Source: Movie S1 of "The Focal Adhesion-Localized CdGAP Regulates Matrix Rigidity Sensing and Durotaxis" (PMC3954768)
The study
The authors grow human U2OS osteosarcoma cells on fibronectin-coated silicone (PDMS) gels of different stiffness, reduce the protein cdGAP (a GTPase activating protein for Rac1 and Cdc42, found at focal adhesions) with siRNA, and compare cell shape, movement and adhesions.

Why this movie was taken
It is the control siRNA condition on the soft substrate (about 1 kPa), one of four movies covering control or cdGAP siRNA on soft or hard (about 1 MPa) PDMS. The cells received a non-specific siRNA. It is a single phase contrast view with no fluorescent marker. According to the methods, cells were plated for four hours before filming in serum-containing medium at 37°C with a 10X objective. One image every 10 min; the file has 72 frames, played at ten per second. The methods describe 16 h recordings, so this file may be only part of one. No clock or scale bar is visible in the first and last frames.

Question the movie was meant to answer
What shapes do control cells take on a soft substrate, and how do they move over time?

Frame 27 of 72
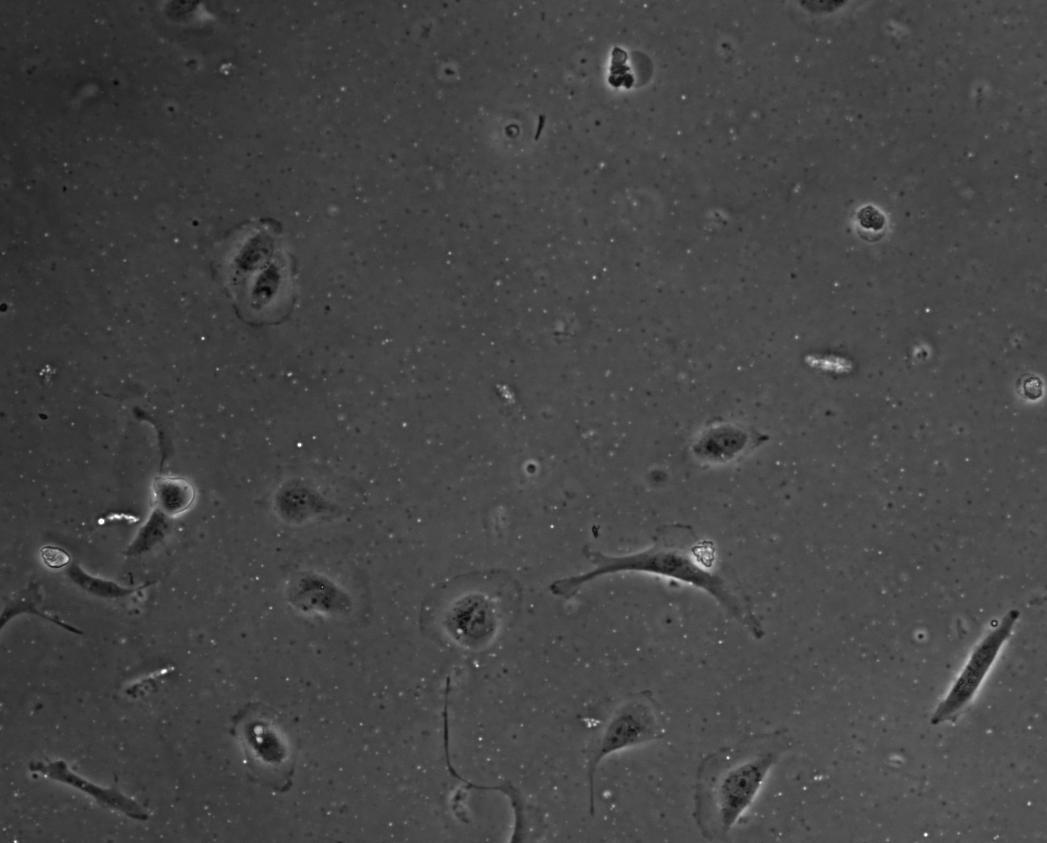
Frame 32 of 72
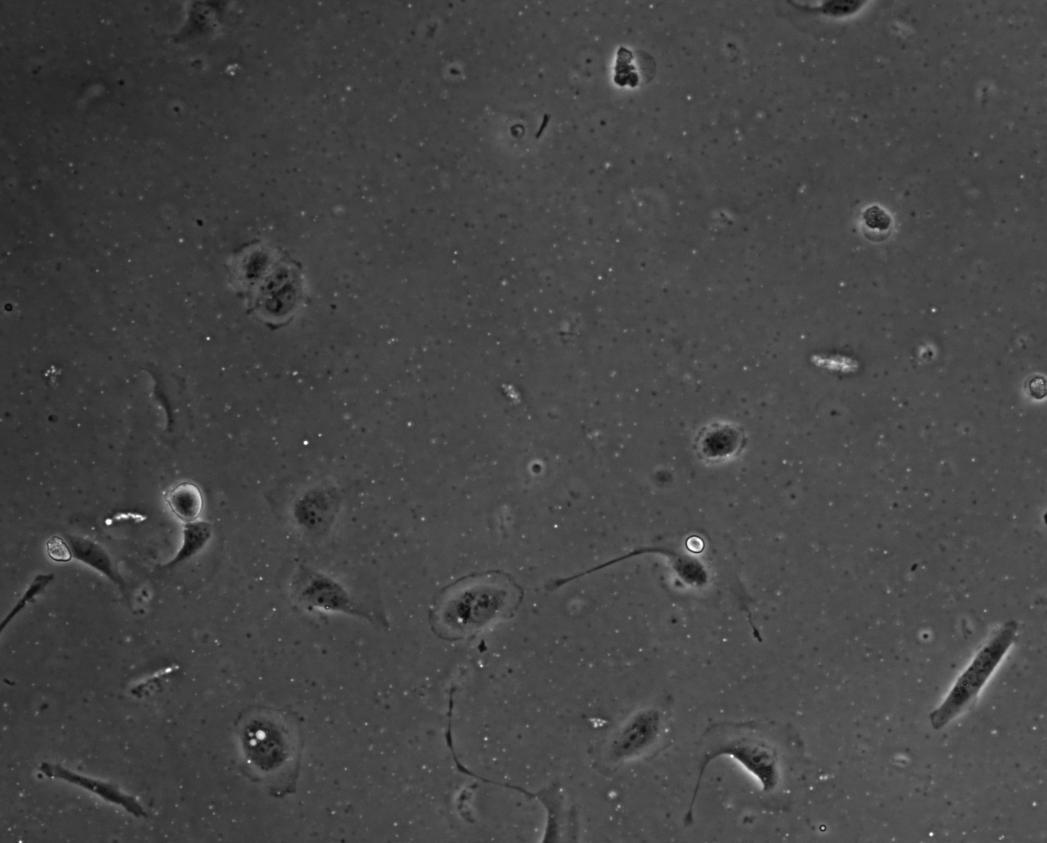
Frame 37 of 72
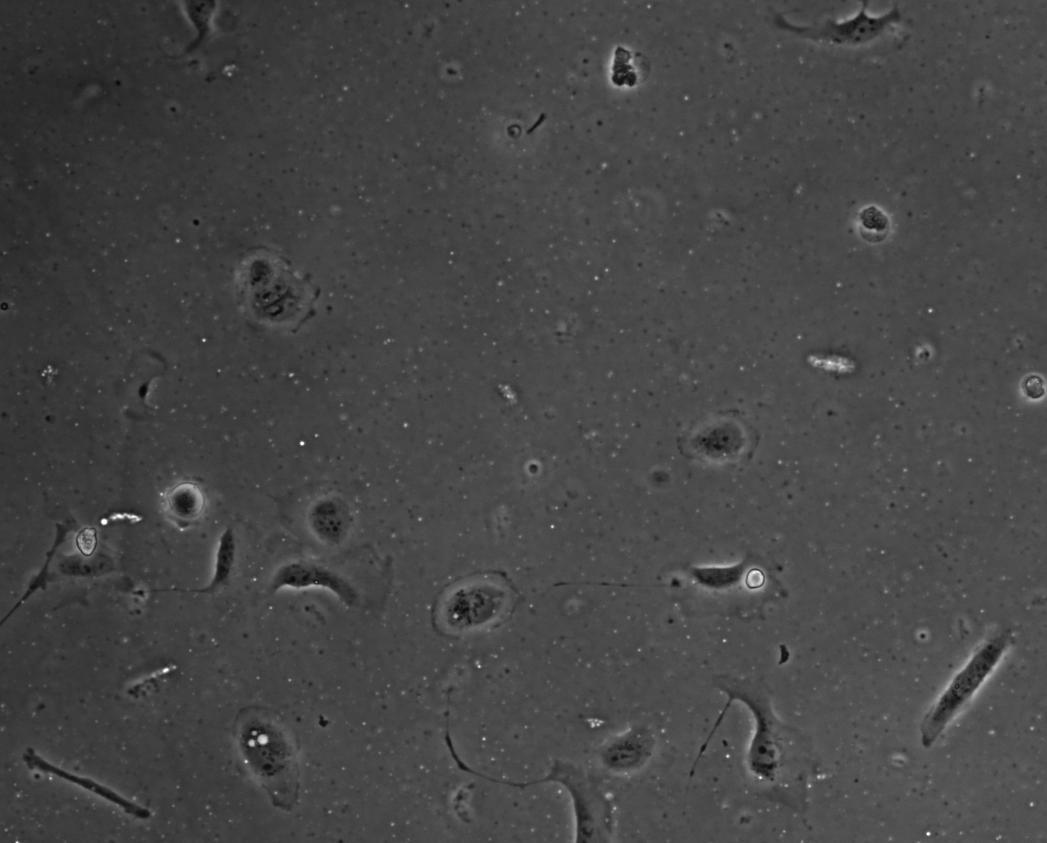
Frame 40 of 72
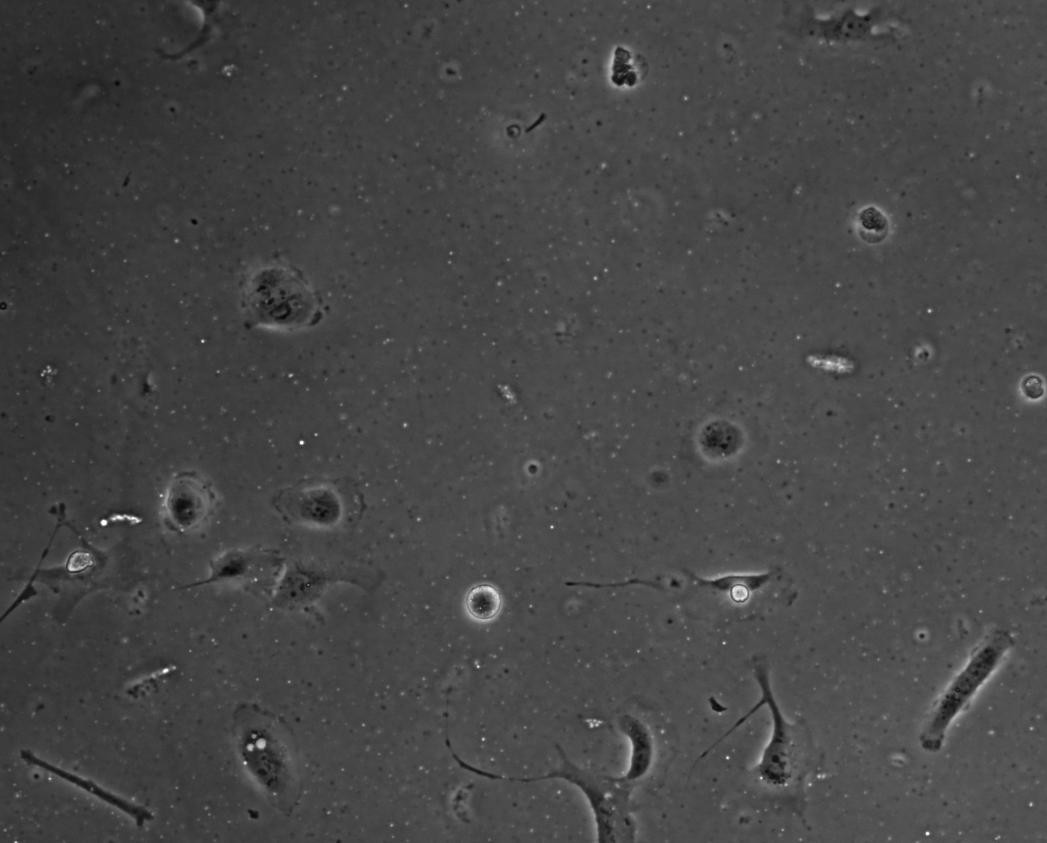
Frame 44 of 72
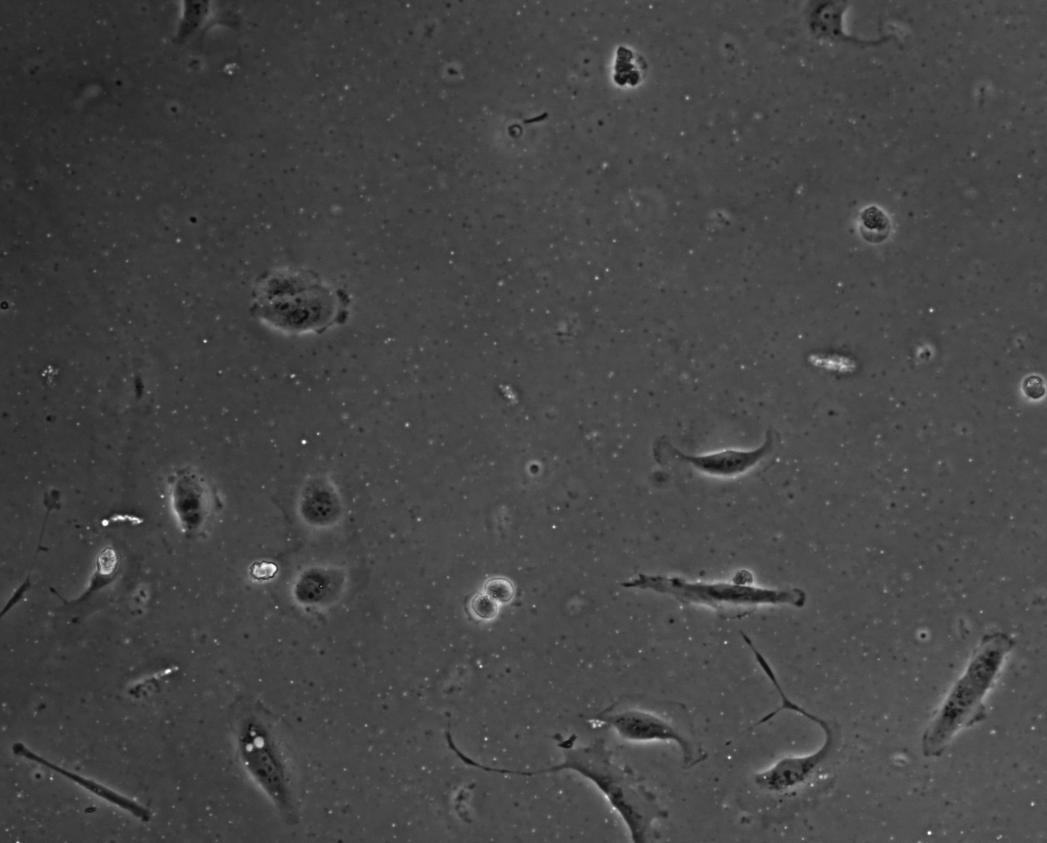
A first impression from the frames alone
A severed arm of the crescent cell keeps changing shape for hours, outlives its parent, then rounds and collapses. The notes do not follow this object. The crescent's upper arm curls at frame 27 and is a separate piece by frame 29, while the nucleated body lies below, next to the post-division sphere. The piece changes form repeatedly without travelling: curved strip, paired strands, and a dark knot with a faint arc around it (frames 29-37). It then shrinks to a small dark streak (39-47), becomes a ragged then smooth bright vesicle (49-57) and a teardrop (59-65), and turns compact and dark at frame 66. Its parent blebs at frame 41, so the fragment stays adherent after the nucleated cell has died. Anucleate cytoplasts that adhere and ruffle are known from other work. Spontaneous shedding by ordinary tearing on a soft gel, followed by a delayed, death-like sequence of rounding, blistering and darkening, is less familiar. It suggests that tearing produces short-lived autonomous pieces with their own decay programme, perhaps limited by ATP or membrane integrity.

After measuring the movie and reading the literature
Torn-off cell arm ruffles, rounds, then collapses
One torn-off arm of a crawling cancer cell, with no visible nucleus, kept changing shape for about three hours, abruptly rounded into a bright bubble and went dark about three hours later; two smaller torn strands also switched to bright beads, but showed no comparable activity.

Limits first: this is phase contrast with no nuclear, membrane, actin or death marker, so the cause of what follows is untested, and fragments were not counted systematically.

The first reader's object is real. A crescent cell crawling in from the left has a long upper arm. At frames 24-27 the sphere of a dividing neighbour rolls onto the arm's neck; by frames 28-30 the arm is separate and the gap is close to bare-gel brightness. No nucleus is visible in the piece.

For about 190 minutes it stays in place and remakes its edge: strip, paired edges, then a dark core in a faint sheet. This is judged by eye and by footprint; a frame-difference measure failed to separate it from background late in the movie. Between frames 48 and 49 it flips from dark and flat to bright and blebby (core contrast -49 to +24), stays bright to 65, and is dark and still by 67 (-43).

Its parent blebs at frame 41 and darkens at 64-65. So the piece stays spread about 70 minutes after its parent starts blebbing, but both darken nearly together, and a shared death signal cannot be excluded for this pair.

Two other severed pieces could be traced. A tail in the same movie parts at about frame 51, becomes a drop, flips to a bead at 64 and darkens at 70. A strand in Movie S2, on hard gel, parts at 55-56 and flips at 67. Thus 3 of 3 traced pieces flip, 2 of 3 are seen to darken, 2 of 3 flip while the likely donor is still spread, but only 1 of 3 shows hours of lamellar activity and only 1 of 3 parts under a dividing neighbour. The two small beads are ring-like, with centres near or below background, and their early phase may be passive recoil. A fourth piece gave no clean step and is not counted; one tail remnant seems to vanish without a bead.

What stands: the sequence is not restricted to soft gel, nor does the flip need a dying parent. The best reading of the main piece is a short-lived cytoplast. A 'decay programme' is not shown; running down would look the same.

The source paper does not report it in the text searched, Figures 1 and 4 or Figure S1; Figures 2 and 3 show other assays and were not opened. The nearest paper I opened, PMC4552846, shows that cut anucleate fragments bleb. Left as new is one spontaneously severed arm followed from separation to apparent lysis, a modest addition. A nuclear dye, a membrane-integrity dye and a caspase reporter would settle the cause.

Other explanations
1. Shared death signal between F1 and its parent. For: parent blebs at 41, piece switches at 49, both darken at 64-67. Against as necessary: the donors of F2 and S2 are still spread at their switch. About 30% as a contributor to F1; untestable here.
2. Passive recoil and flapping. For: F2 and S2 look like strands contracting into drops. Against for F1: fixed site, broad sheet whose edges change side over 19 frames. About 5-8% for F1; about 50% for the pre-switch phase of F2 and S2.
3. Hidden nucleus or a small whole cell. Against: thin strip, no nuclear outline. About 5%, no DNA stain.
4. Persisting thread below resolution. The gap reads as background after about frame 30, but S4 pieces stay on barely visible threads, which shows the risk. About 10%.
5. Focus or medium change. Against: switches at different frames (49, 64) with neighbours sharp. For: darkenings of parent, F1 and F2 cluster at 64-70. About 5%.
6. Migrasome. F1 is a whole arm, far larger than the stated ~2 um. F2 and S2 are nearer that class and cannot be excluded from it without a scale bar.

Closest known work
Nearest opened: PMC4552846 (passages read). Anucleate fragments cut by microneedle from Dictyostelium and human leukocytes bleb vigorously while nucleated halves keep migrating, linked to microtubule loss. Same: anucleate piece that blebs. Differs: artificial cut, blebs soon after cutting (counted over 5 min), no reported hours-long spread phase or lysis in the passages read. What is left as new: one spontaneously severed U2OS arm followed from separation to apparent lysis.
PMC12341899 (passages): enucleated Amoeba proteus migrate. Same: no nucleus needed. Differs: protist, surgery.
PMC7500557 (one passage): chemically enucleated cells reseeded and measured 3-5 h later. Same: cytoplasts adhere for hours. Differs: no decay sequence read.
PMC11473597 (passages): migrasomes left on retraction fibres rupture or are engulfed. Differs: about 2 um vesicles.
PMC13419584 (abstract only, not opened): motile anuclear neutrophil cytoplasts arising in lung capillaries. Differs: neutrophils in vivo.
From memory, not retrieved: Albrecht-Buehler's microplasts, keratocyte fragments, apoptosis in enucleated cytoplasts, tumour cytoplasts in lung. Leads only, but they make a known kind very likely.

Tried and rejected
Frame-difference activity: did not separate F1 from background late in the movie. Fixed-radius contrast tracker jumped between halo and core, with false S2 steps at 64-66; replaced by a segmented core, which is good for F1, usable at the F2 and S2 switches, unclear for F3, and failed on the parent, which was read by eye. F3 was counted as a partial repeat in my first draft; dropped because it has no clean step and no traced parent. A trend of larger pieces lasting longer was dropped: three points. Claim of a difference between tethered and severed pieces dropped: not counted. S4 crescent arms at frames 40-56 and 68-71 stay on a thread. S3 strand is reabsorbed. A short tail remnant in Movie S1 near frames 22-24 is gone by 26 with no bead seen; its parting was not verified, so it is a possible counterexample. Fragment frequency on soft versus hard gel was not tested: too few events and no census.

